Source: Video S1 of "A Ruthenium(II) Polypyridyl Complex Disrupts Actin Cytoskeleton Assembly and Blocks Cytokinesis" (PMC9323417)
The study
The authors take a compound containing two ruthenium atoms, RuRuPhen, and test what it does to the protein actin in the test tube and to living cultured cells, including how they divide.

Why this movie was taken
It is an untreated control, to be compared with films of cells given 100 µM RuRuPhen. The cells are CP70 (A2780-CP70), a human cancer cell line. The view is a single panel: a grey transmitted-light image with a red channel laid over it. The paper does not say what the red channel reports here; no dye or label is mentioned for this film. The dark band at the top of the first frame is not explained. The film covers 0 to 20 h in 121 frames, so about 10 min per frame if evenly spaced. No clock or scale bar is printed. The file has no specific caption; file order and the faint, noisy red channel suggest Video S1, but Video S2 (also untreated) is possible, and a treated film cannot be fully excluded.

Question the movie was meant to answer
How do untreated CP70 cells look, move and divide over 20 h, as a baseline for treated cells?

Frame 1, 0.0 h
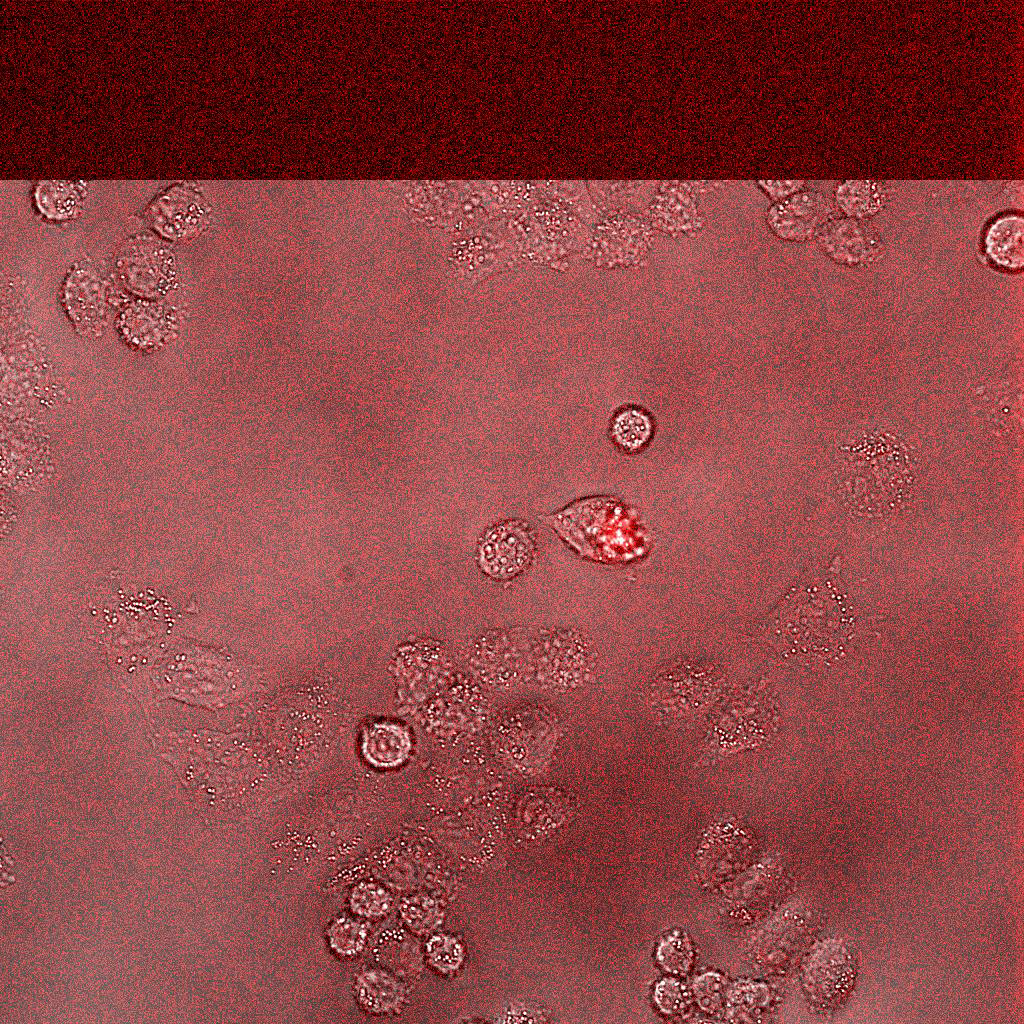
CP70 cells are a cisplatin-resistant line derived from A2780 human ovarian carcinoma, and here they grow attached to the dish. In adherent cells generally, actin polymerising at the edge pushes out lamellipodia, adhesions grip the substrate, and actomyosin pulls the rear forward. At mitosis the same cortex rounds the cell up, and a contractile ring then pinches it in two before the daughters respread. RuRuPhen is being tested against actin, so this presumably untreated film should show how often and how well these cells spread, crawl and divide without it.

The culture is sparse, with cells in loose islands separated by open substrate they could move into or fill by dividing. Many are well spread, so thin that their margins nearly vanish and mainly their refractile granules, probably vesicles or lipid droplets, reveal them. Others are compact and clustered. A few are round with sharp dark rims, which could mean mitosis, incomplete attachment or dying; the small isolated one looks less like a mitotic cell, but only time will tell.

One teardrop-shaped cell tapers toward its neighbour, possibly a retracting tail, and holds bright fluorescent clumps at its blunt end. With the label unspecified, these could be dye-filled vesicles, autofluorescence or damage; elsewhere the channel is mostly noise.

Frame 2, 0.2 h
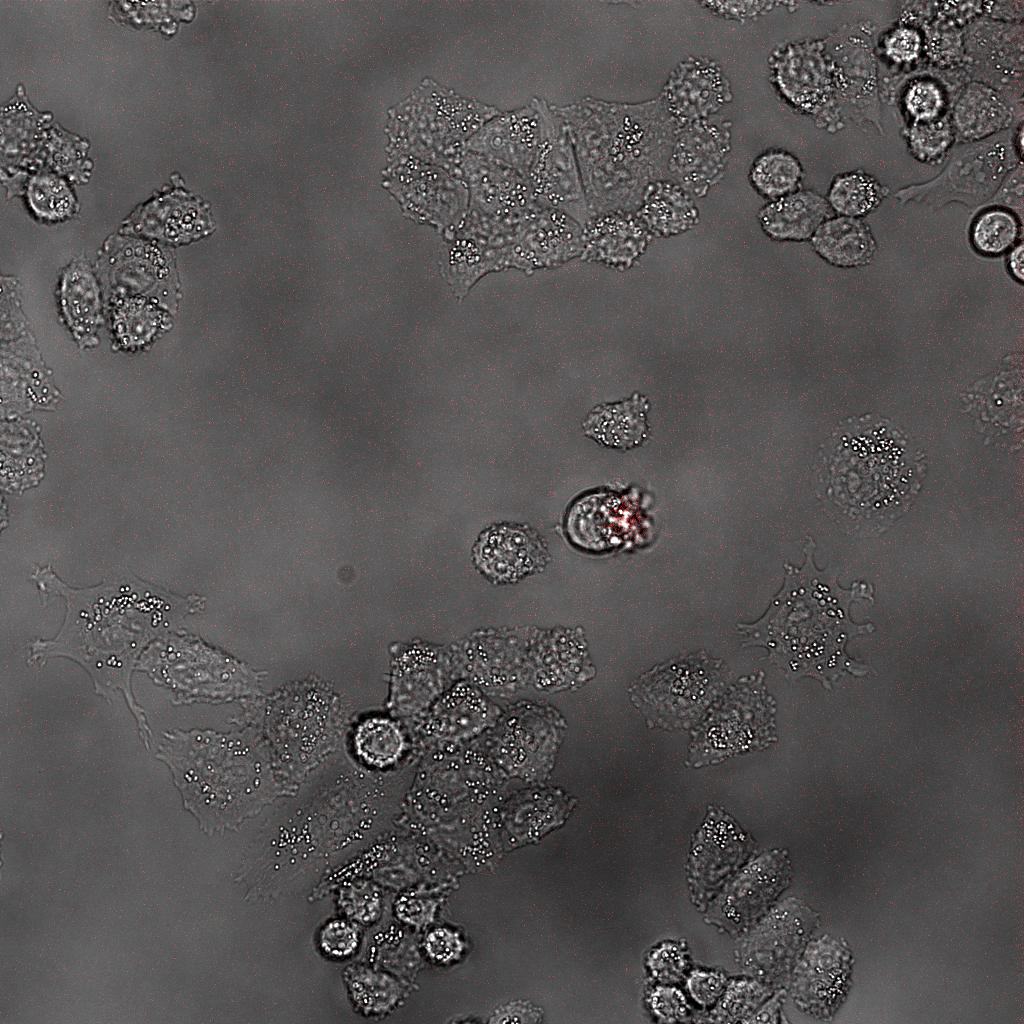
The small isolated round cell has attached or respread within about ten minutes: its smooth, dark-rimmed sphere is now a flatter, angular body with a ragged margin and a short protrusion. Actin-driven protrusion and new adhesions probably did this. That argues against a dying cell, though its earlier rounding remains unexplained.

Its fluorescent neighbour went the other way. It lost its taper and rounded up, leaving only a wisp on the tail side, so the retracting-tail reading gains support. Small bulges now crowd its fluorescent end, resembling blebs, where pressure pushes membrane off a weakened actin cortex. Such one-sided blebbing suggests stress or early death more than mitosis, but recovery is possible.

The sharply rimmed cell in the lower island stays round, compatible with mitosis. Elsewhere, pointed arms and thin sheets are clearer, partly because focus improved, so their growth is uncertain. The fall in background red is probably an imaging change.

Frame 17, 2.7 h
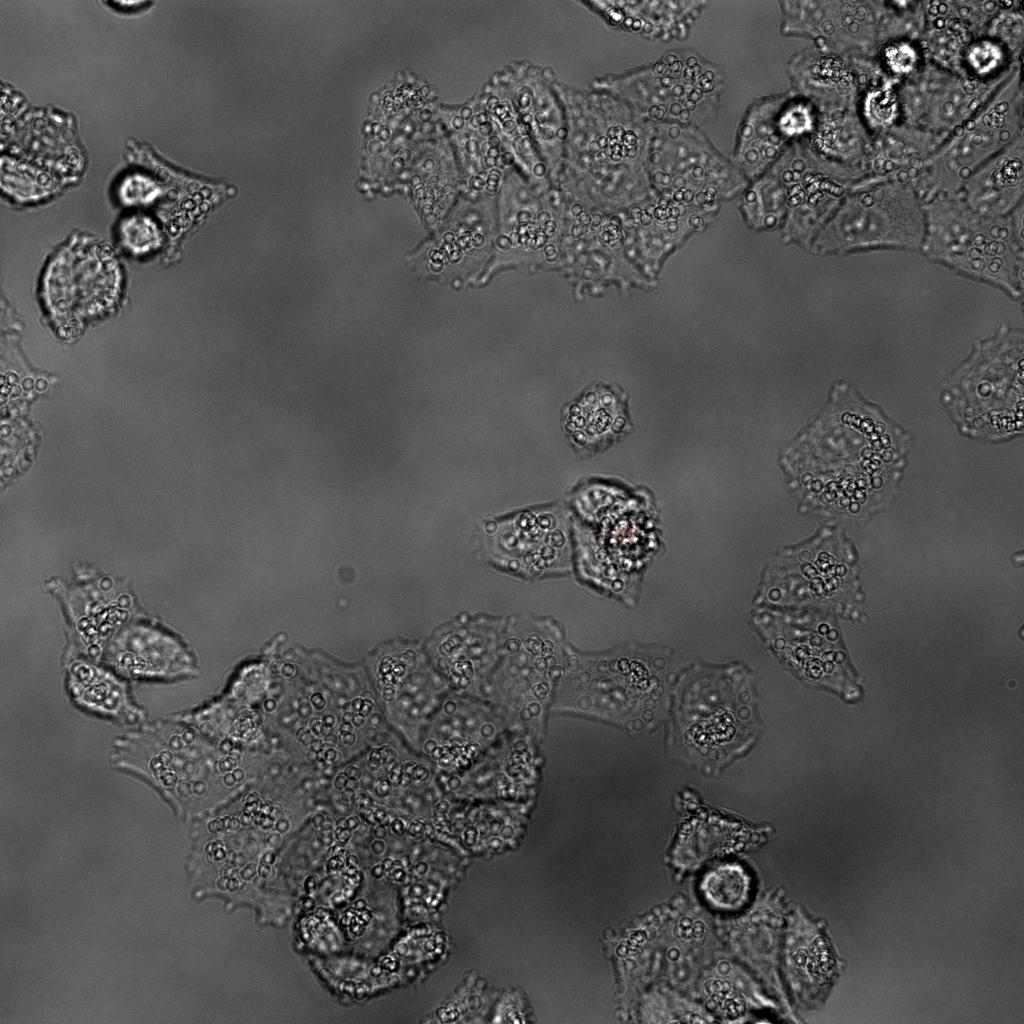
CP70 cells are cycling and complete mitosis quickly. The sharply rimmed cell in the lower island was indeed mitotic: it split within about half an hour, and its daughters soon flattened back into the sheet. At least four more cells rounded and became pairs, including both spiky, well-spread cells. The isolated one was a sphere by 0.8 h, carried a straight bar at 1.0 h, probably chromosomes aligned at metaphase, and was two cells by 1.2 h and two flat neighbours by 1.8 h. Cortical contraction probably drives this rounding, a contractile ring the cleavage, and renewed actin protrusion and adhesion the respreading. Another sharply rimmed cell beside the lowest island is a new candidate.

The fluorescent cell was probably not dying, as I suggested: it respread, rounded and apparently divided, so its clumps may be debris stuck to it.

Clustered round cells are also flattening and joining islands, although small bright spheres persist on the most crowded one, perhaps dead or poorly attached. The granules' ringed look is probably defocus, not swelling.

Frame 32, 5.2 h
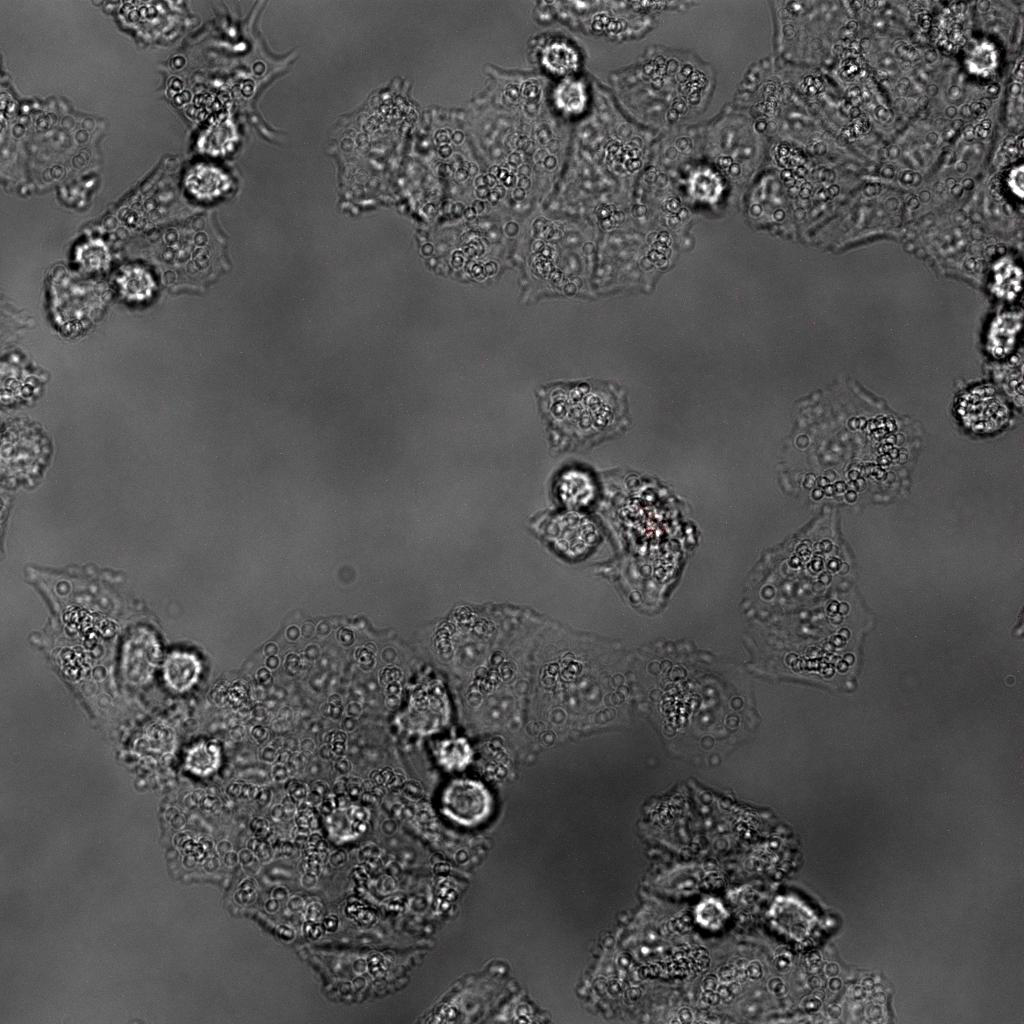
CP70 cells are dividing in a burst, with at least eight divisions across the islands. The candidate beside the lowest island was mitotic: it split by 3.0 h as its spiky neighbour rounded, and that cell split by 3.5 h. A third cell touching them carried a metaphase-like bar at 3.2 h and split by 3.3 h. Most of their daughters had flattened back by 4.3 h. The fluorescent cell's neighbour shows the sequence best: spread at 4.2 h, a sphere at 4.5 h and two cells by 4.8 h. Several other cells were round at 4.3 h and paired by 4.7 h, so rounding and cleavage usually take well under an hour. The clustering in time may be chance or partial synchrony after plating.

Sisters do not always respread together: in the lower island, one has begun flattening while the other stays bright. Such daughters show that small bright spheres need not be dead, as I suggested earlier, although one at the edge of an upper island has persisted since 2.7 h without dividing.

The two upper islands now touch, probably through spreading and crawling. The clump-bearing cell also spreads, further weakening the dying interpretation.

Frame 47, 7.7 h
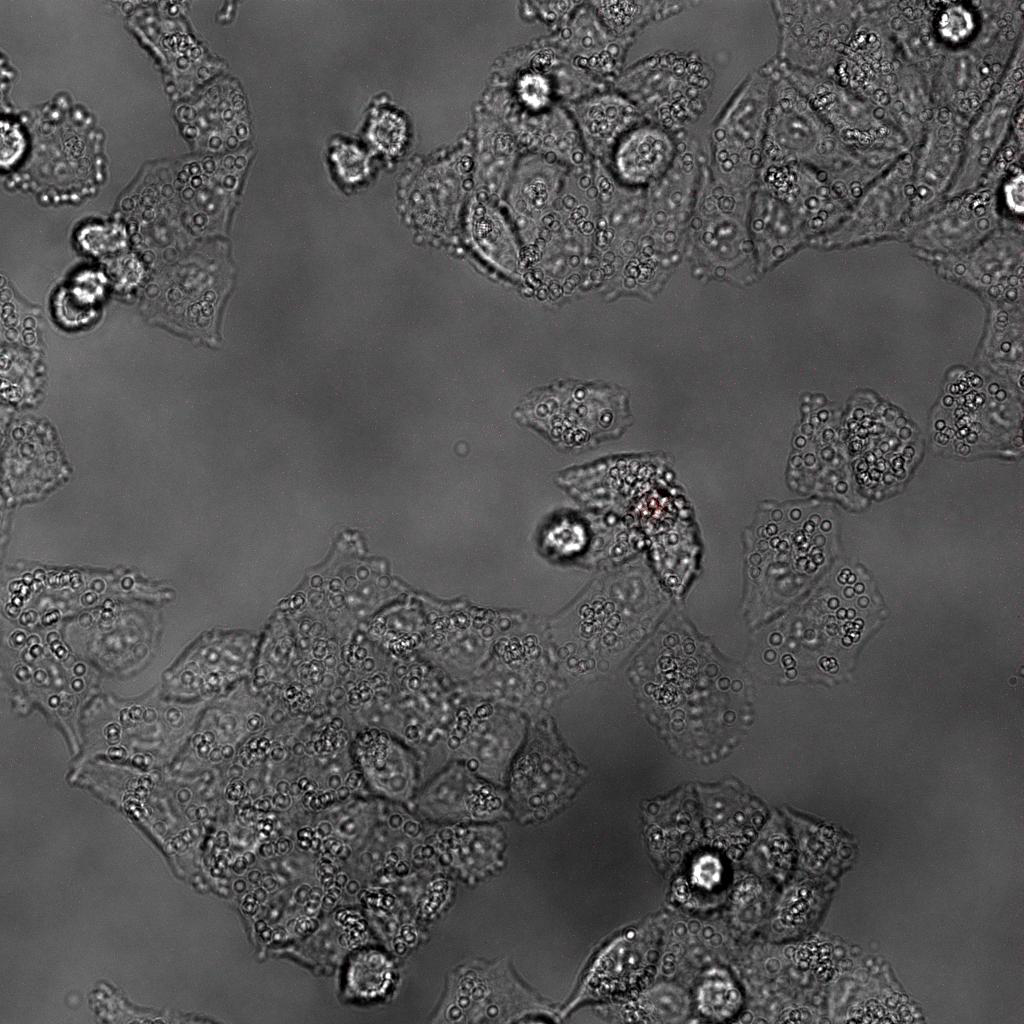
CP70 cells keep dividing and return their daughters to the sheet quickly, so the lower island grows crowded with smaller cells. Its sharply rimmed edge cell split by 5.3 h, and the daughters flattened by about 6.8 h, one then spreading a pointed margin into open substrate. A large granular cell standing apart near the earlier isolated pair, undivided until now, passed through the same sequence: a sphere at 6.3 h, two cells at 6.8 h and respread by 7.3 h. At the upper island's edge, a cell pulled away from its neighbours as it rounded, by 7.0 h, and divided while detached by 7.3 h, probably because rounding weakened adhesion and cell-cell contacts.

One division looks unusual: an unusually large cell in that island rounded by 6.3 h, became three-cornered at 6.8 h and left two visibly unequal daughters by 7.0 h. It may be polyploid or multipolar, but overlap could mislead.

Respreading can also be long delayed and then abrupt. The bright sphere that had persisted between the upper islands since 2.7 h flattened completely between 5.5 and 5.8 h and filled the space between them, so it was viable. Other bright spheres have not respread, including the supposed sister beside the fluorescent cell; they may be delayed, arrested or poorly attached.

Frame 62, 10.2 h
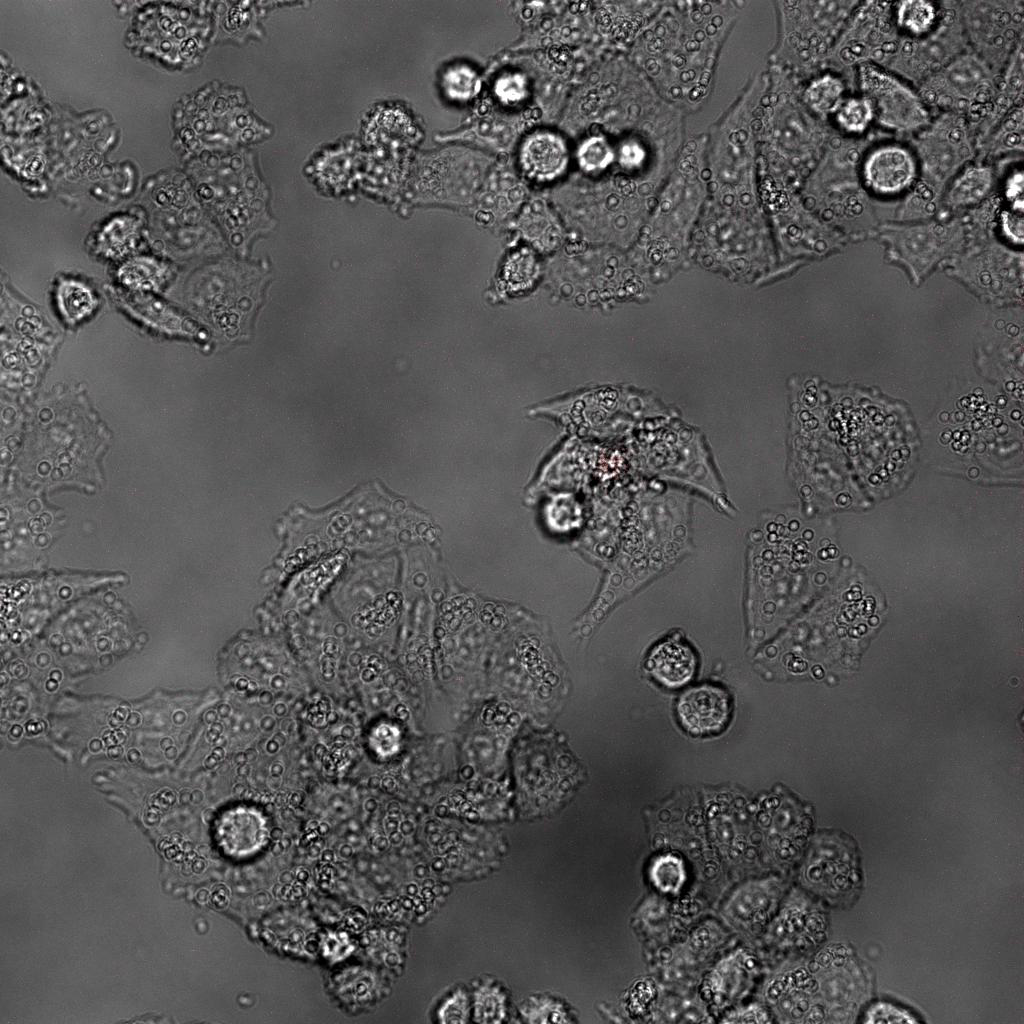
CP70 cells are still dividing briskly while neighbours rearrange their contacts. The spread cell beside the lower island withdrew its margin over about an hour, lost contact with the cell above, was a sphere at 9.7 h and two cells by 10.2 h. More cells rounded and divided in both upper islands.

Not every division keeps pace. A lower-island cell split by 8.3 h, but one product remains a bright sphere almost two hours later, and a sphere from a division at the island's bottom edge at about 8.8 h is also unspread. A large cell there rounded gradually from about 9.0 h and is still undivided; slow mitotic entry or delay is possible.

Crawling and spreading reorganise the cells around the fluorescent clumps. The small neighbour that was round when filming began met them by 8.0 h and joined them, while another cell left the lower island, trailing a long tail where adhesions probably released late. The bright sphere beside them stays attached but unspread. The detached pair has rejoined its island, and several clustered round cells at the far left have flattened, so those were viable.

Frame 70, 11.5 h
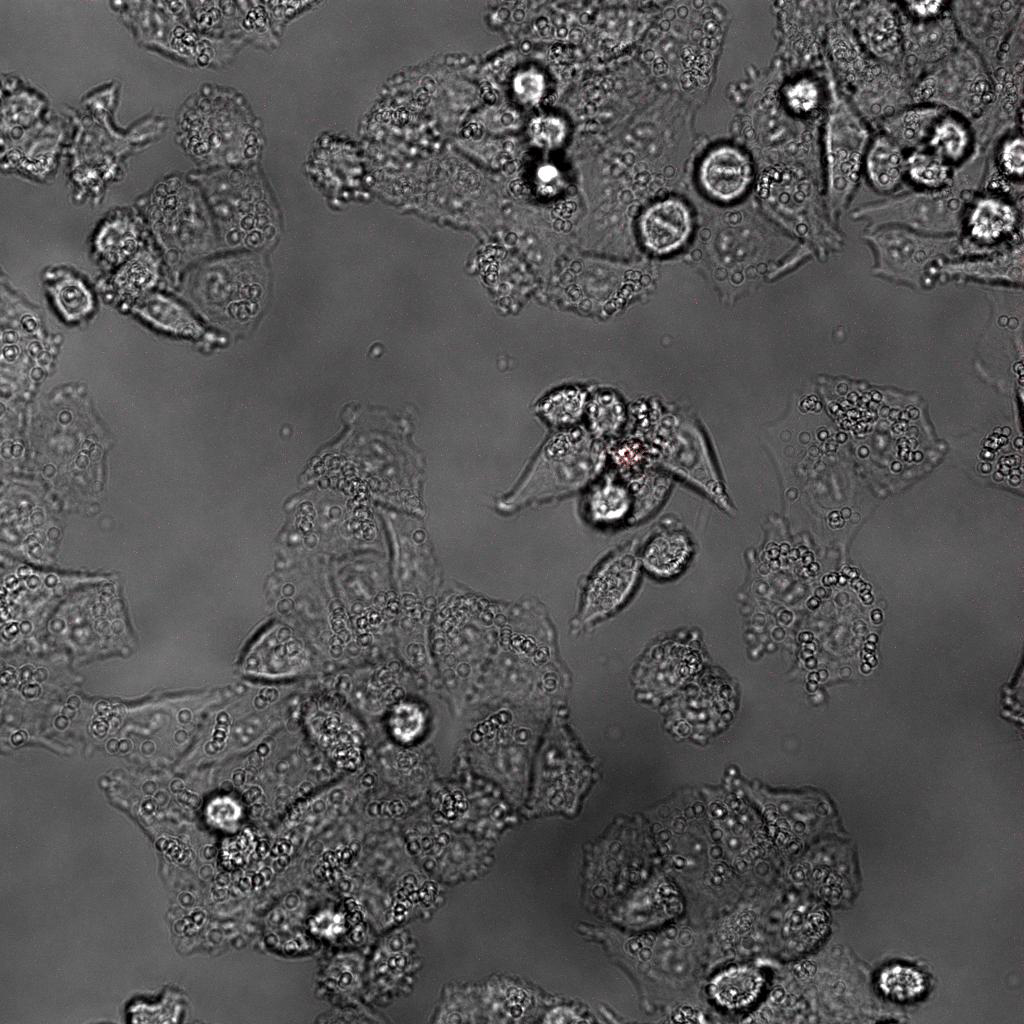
CP70 cells still move rapidly through mitosis, and two now probably show metaphase. These neighbours at the upper islands' edge drew in to spindle shapes at 11.3 h and were spheres by 11.5 h, each crossed by a straight bar, probably chromosomes aligned by the spindle. A cell to their right with a similar bar at 11.3 h appears paired at 11.5 h, as anaphase and cleavage would produce. The neighbours' matching timing suggests sisters, though this is a guess.

Beside the fluorescent clumps, the upper cell rounded by 10.7 h and the tailed cell by 11.0 h; each was two cells about 20 min later. The tailed cell's daughters respread unequally, one already elongated. The clumps persist through these divisions, consistent with adherent debris.

The slowly rounding lower-island cell did divide, by 10.5 h, so it was delayed rather than blocked; one of its daughters stays round. The sphere left in mid-island by the 8.3 h division is still unspread after three hours, about as long as the upper-island sphere waited before flattening, so a long lag remains possible.

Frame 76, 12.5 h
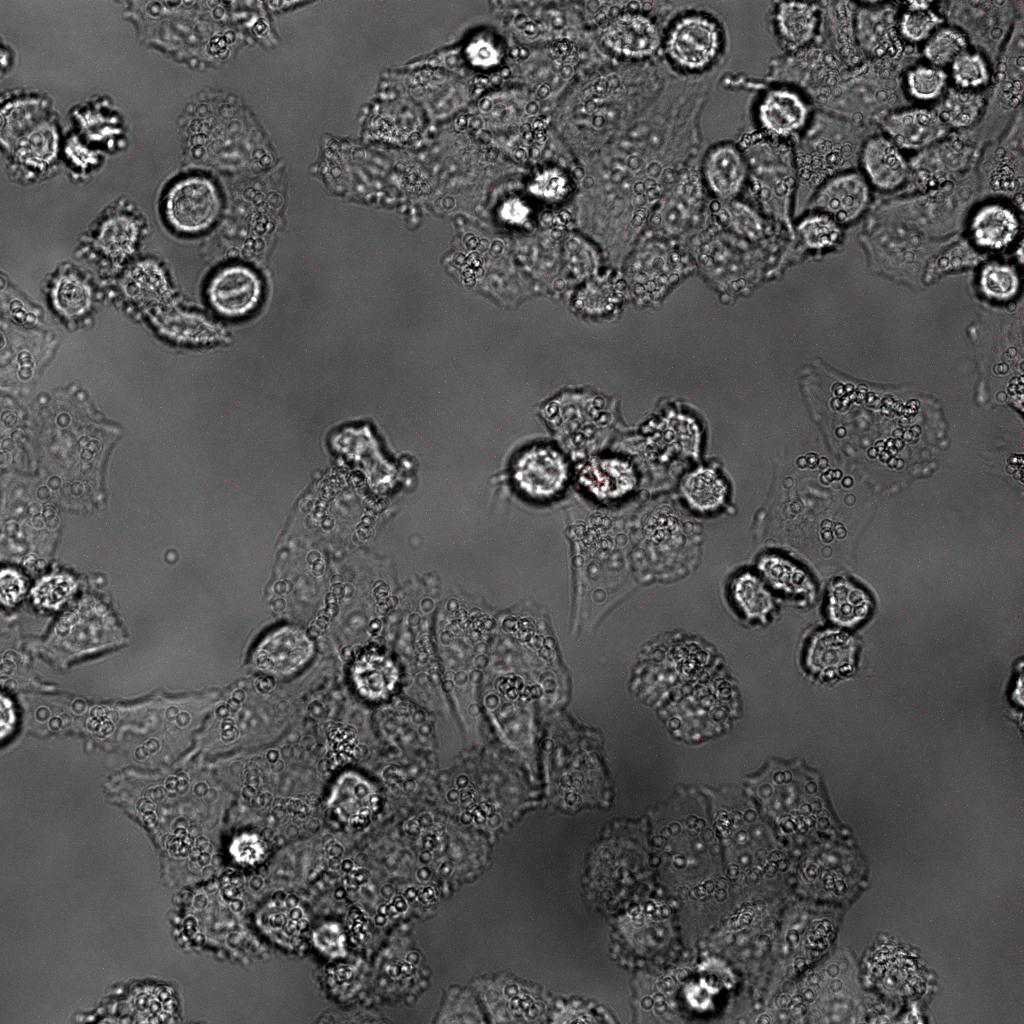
CP70 cells confirm the metaphase reading: both barred neighbours divided, one by 11.7 h and the other by 11.8 h. The second one's daughters lay on either side of its bar, as expected when the spindle segregates chromosomes and positions the cleavage ring across its axis. The ten-minute gap keeps the sister guess plausible. Two flat granular neighbours to the right of the fluorescent cluster behaved similarly, both spheres by 12.2 h and four cells by 12.5 h, so cleavage itself is very quick. Two more cells in the left island have rounded, one crossed by a bar.

Respreading can still follow a long wait: the mid-island sphere of the lower island, round since the division at 8.3 h, had flattened by 11.7 h.

Beside the clumps, the tapered cell pulled in, rounded and split between 11.8 and 12.5 h, while its partner withdrew its tail into a sphere, leaving fine threads, probably retraction fibres. The clumps now overlie the bright, unspread sphere, which may have bound or engulfed them.

At far left, a branched cell rounded, then became bright and strongly lobed by 12.3 h. This could be apoptotic blebbing, although vigorous blebbing during division is possible.

